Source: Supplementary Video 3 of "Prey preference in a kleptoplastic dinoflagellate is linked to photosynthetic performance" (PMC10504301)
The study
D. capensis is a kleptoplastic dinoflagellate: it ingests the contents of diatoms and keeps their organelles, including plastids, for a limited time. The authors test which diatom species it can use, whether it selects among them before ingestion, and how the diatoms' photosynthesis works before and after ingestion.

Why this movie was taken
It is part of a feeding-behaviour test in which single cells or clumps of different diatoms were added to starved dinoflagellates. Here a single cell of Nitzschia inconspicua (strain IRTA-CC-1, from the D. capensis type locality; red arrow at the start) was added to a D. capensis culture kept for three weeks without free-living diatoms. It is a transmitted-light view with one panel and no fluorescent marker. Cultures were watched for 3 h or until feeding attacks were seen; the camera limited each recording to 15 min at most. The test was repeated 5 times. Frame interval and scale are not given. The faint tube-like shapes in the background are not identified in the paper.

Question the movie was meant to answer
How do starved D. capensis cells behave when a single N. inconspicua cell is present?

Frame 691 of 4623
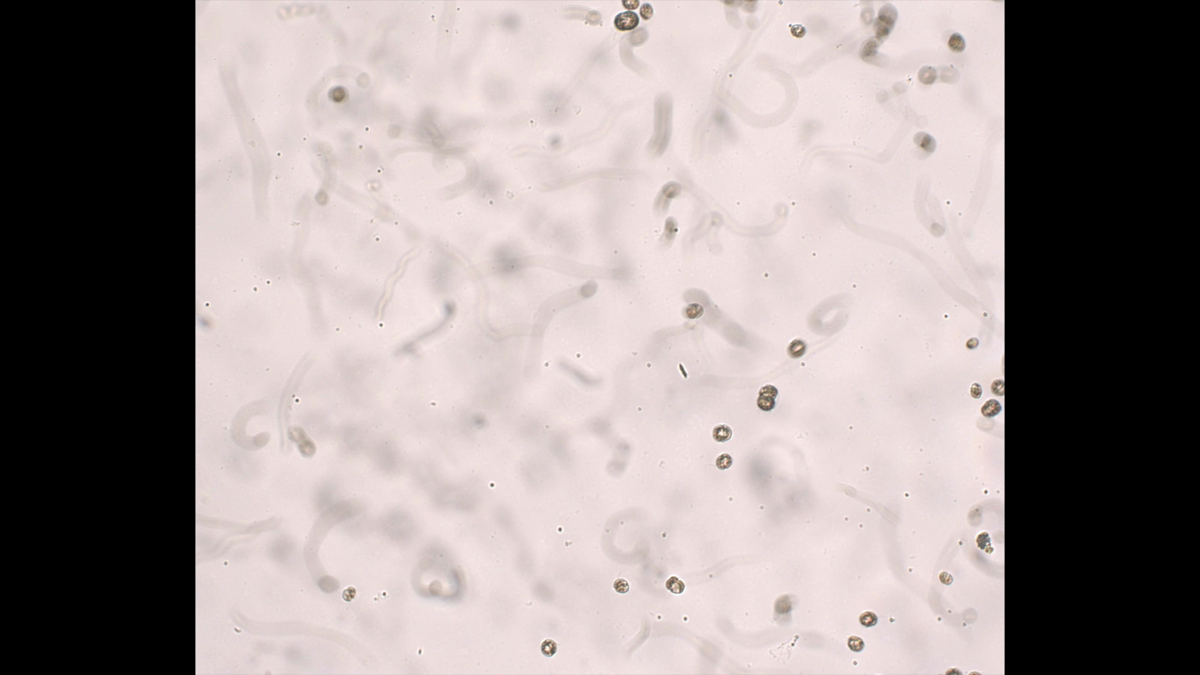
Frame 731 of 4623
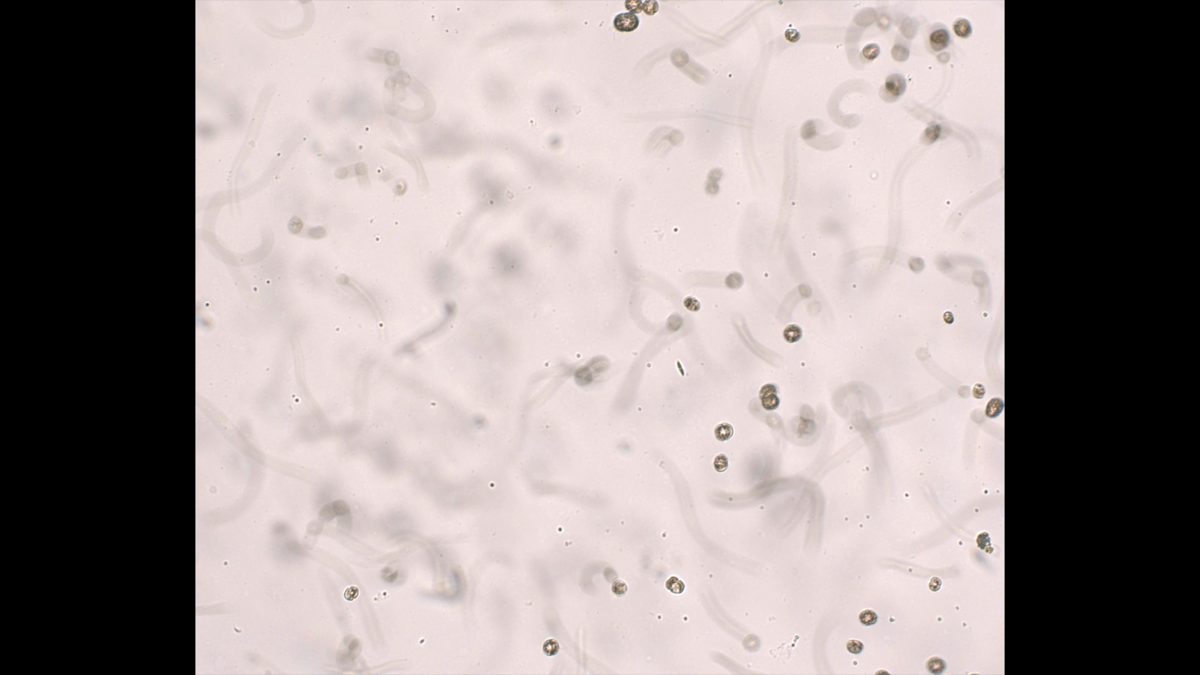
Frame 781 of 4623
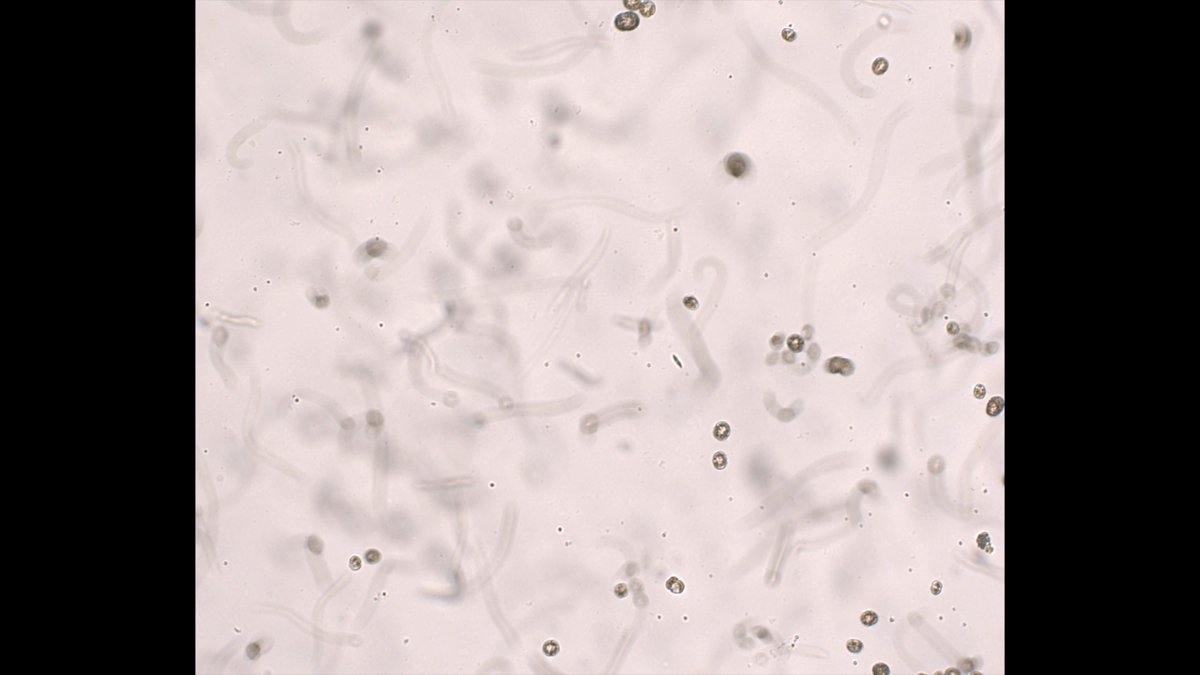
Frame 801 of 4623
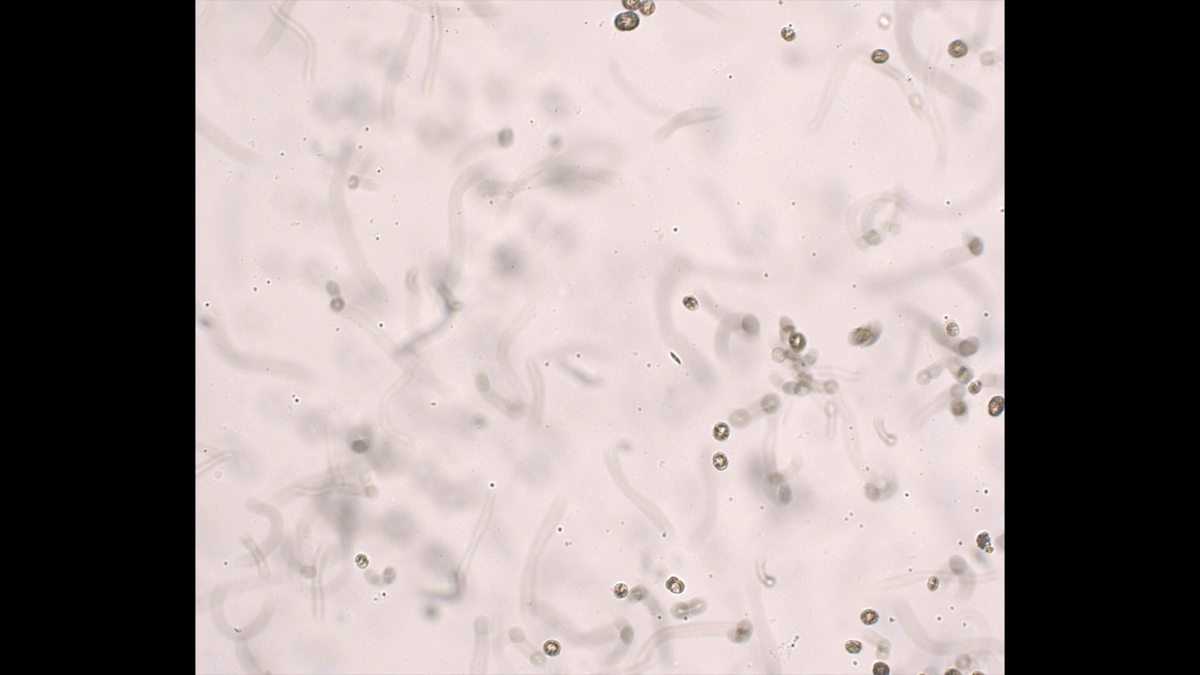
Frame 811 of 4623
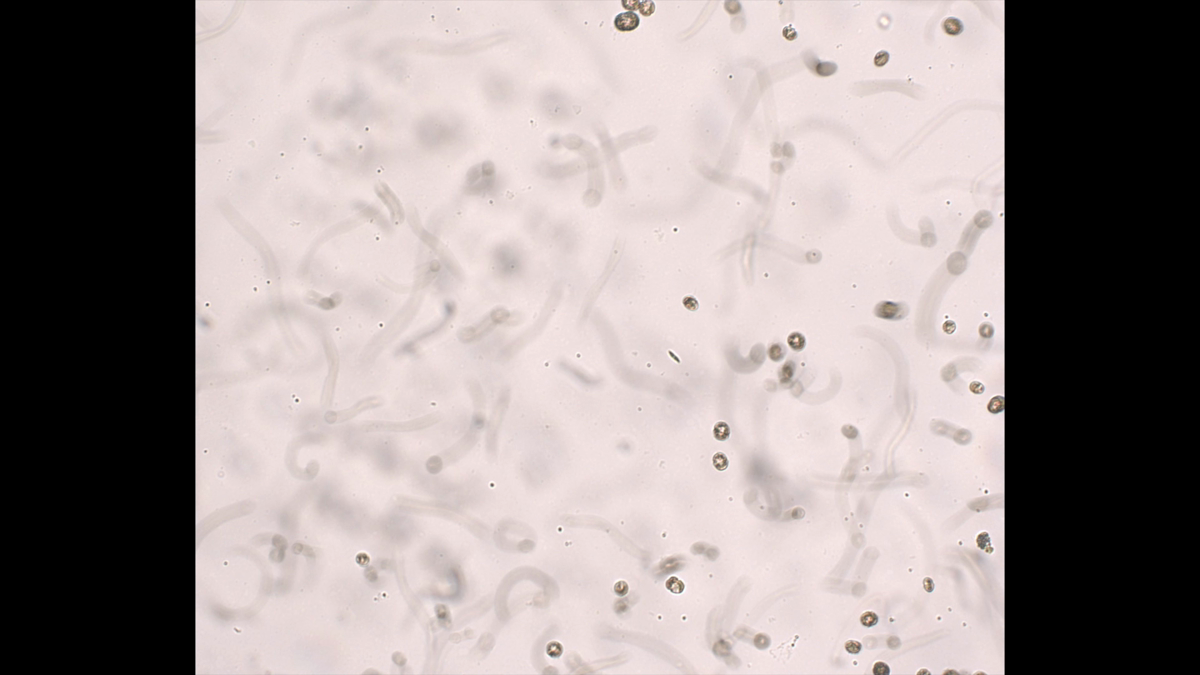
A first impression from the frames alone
Field-wide burst of predator-to-predator gathering while the prey is ignored. Swimmers gather around several separate dinoflagellates within one window. They ring the central cell at 781-801. At 841 a dense knot forms far away while bodies also collect at the lower settled pair. By about 1057 most swimmers are long, free trails again. Gatherings in several places at once suggest a shared state or trigger, not one leaking cell. Swarming around a partner is known from mating in other dinoflagellates, so starvation-induced gamete behaviour is a candidate. Inspection of neighbours or attempted cannibalism are alternatives. Smaller groups at 265 and 529-581 mean the surge is not needed to start it. Bodies at trail ends inflate the counts.

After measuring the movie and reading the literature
Starved dinoflagellates briefly crowd around each other
In two of two single-diatom movies of a hungry diatom-eating dinoflagellate, swimmers at times form short-lived knots with no diatom visible in them, but why they gather, and whether it exceeds what crowding and slow swimming would give in this movie, is not settled.

The test that would decide this, following each swimmer through short exposures, cannot be done on these files, and the two pair measures I could run show no rise in clustering in frames 691-937. They also missed knots that are plain to the eye, so they leave the matter open.

Starved Durinskia capensis were offered one diatom they are reported not to attack, and it stays untouched in 12 of 12 sampled frames from 753 to 841. What changes is the swimmers. Summed absorbance, a rough count, goes from 70 cell units early to 96 in the window and 51 later. The slow, compact share rises from 0.28 to about 0.40 and falls to 0.17. The rise begins near frame 500, and knots are present at 601-617, before the field is swept at 657-673.

Knots are real in part. Peak local density passes five units in 10 of 31 window frames against 2 of 31 random surrogates, and in 1 of 403 late frames. But that late hit is a single dark cell, 7 of the 10 window hits contain such cells, and the median frame hardly differs from random (4.35 against 4.00). One knot, at 841, is beyond doubt several cells. The main knots come mostly in sequence across the field, not all at once.

The best support is Video 2: a drifting cluster of up to about nine bodies with no diatom visible in it, over nearly 200 frames, and an earlier knot on granular debris. Thus 2 of 2 single-diatom movies show knots. Sampled frames of Video 4 do not, though swimmers there are sparse. All is one clone, with no fed control, so a role for starvation is untested.

I lean to attraction to some conspecifics or their leaked contents (about 40%, inferred). Density and slowing alone are close behind (30%). Gamete swarming (20%) has a precedent in Scrippsiella, whose gametes aggregate in nutrient-poor medium, but this culture is clonal and no fusion is seen. No feeding on a conspecific is seen either.

The source text and video legends that I read describe only attacks on diatoms, and Fig. 1 shows growth only. What remains new is modest: brief gatherings among D. capensis cells, of unknown cause.

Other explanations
1. Density and slowing alone, with knots picked at the peak, about 30%. For: number and slow share rise together; median densest disc 4.35 against 4.00 Poisson; pair measure does not rise. Against: 10 of 31 against 2 of 31 frames over 5 units and the resolved knot at 841; Video 2's cluster persists at about 40 units.
2. Gamete swarming, about 20%. For: starved culture; bodies round a larger dark cell at 849-873; gametes of other dinoflagellates aggregate. Against: clonal culture, so selfing is needed; no lasting pairs, fusion or zygote; a dark, large look may be focus.
3. The sweep at 657-673 as cause, about 5%. Rise and first knots precede it, though it may have added to the surge.
4. One or two circling cells or exposure ghosts throughout, about 5%. Possible for rings such as 785; does not fit 841-849 or Video 2 frame 641.

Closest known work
PMC8596432 (opened, keyword passages) is nearest: Scrippsiella lachrymosa in nutrient-poor encystment medium yields gametes that swim distinctively, mate and aggregate, possibly by chemotaxis. Same: gathering of conspecifics in a nutritionally stressed dinoflagellate. Differs: gametes and mating are identified there; here neither is shown.
PMC6642167 (opened, keyword passages): D. capensis attacks and sucks out a Nitzschia cell, two predators on one diatom. Same species and approach behaviour; the target is a diatom, and nothing on conspecifics was returned.
PMC10504301 (source, opened): same movies, diatom-directed attacks only.
PMC5029500 (listing only, not opened): Oxyrrhis review, unverified lead.
Left as new: knots among D. capensis cells with no diatom visible in them, in two movies of one clone. Searches 21-23, 31-33 and 38 gave no closer match.

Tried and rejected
Blob-pair counts and the cross-frame pair measure: both came out against extra clustering in the window, and both also missed visible knots, so neither is used as proof either way. The blob count near the diatom (0-1 against 0.2-0.4 expected) is dropped for the same reason. First disc printout lost, recomputed. Absorbance as an exact cell number rejected: one dark cell scored 6.2, and red arrows score in both movies. The sweep as sole trigger rejected by timing. No real time assigned, since the frame interval is unknown. Not run: tracking at full frame rate, fed and diatom-free controls (no such movie), DNA stain, plastid fluorescence.

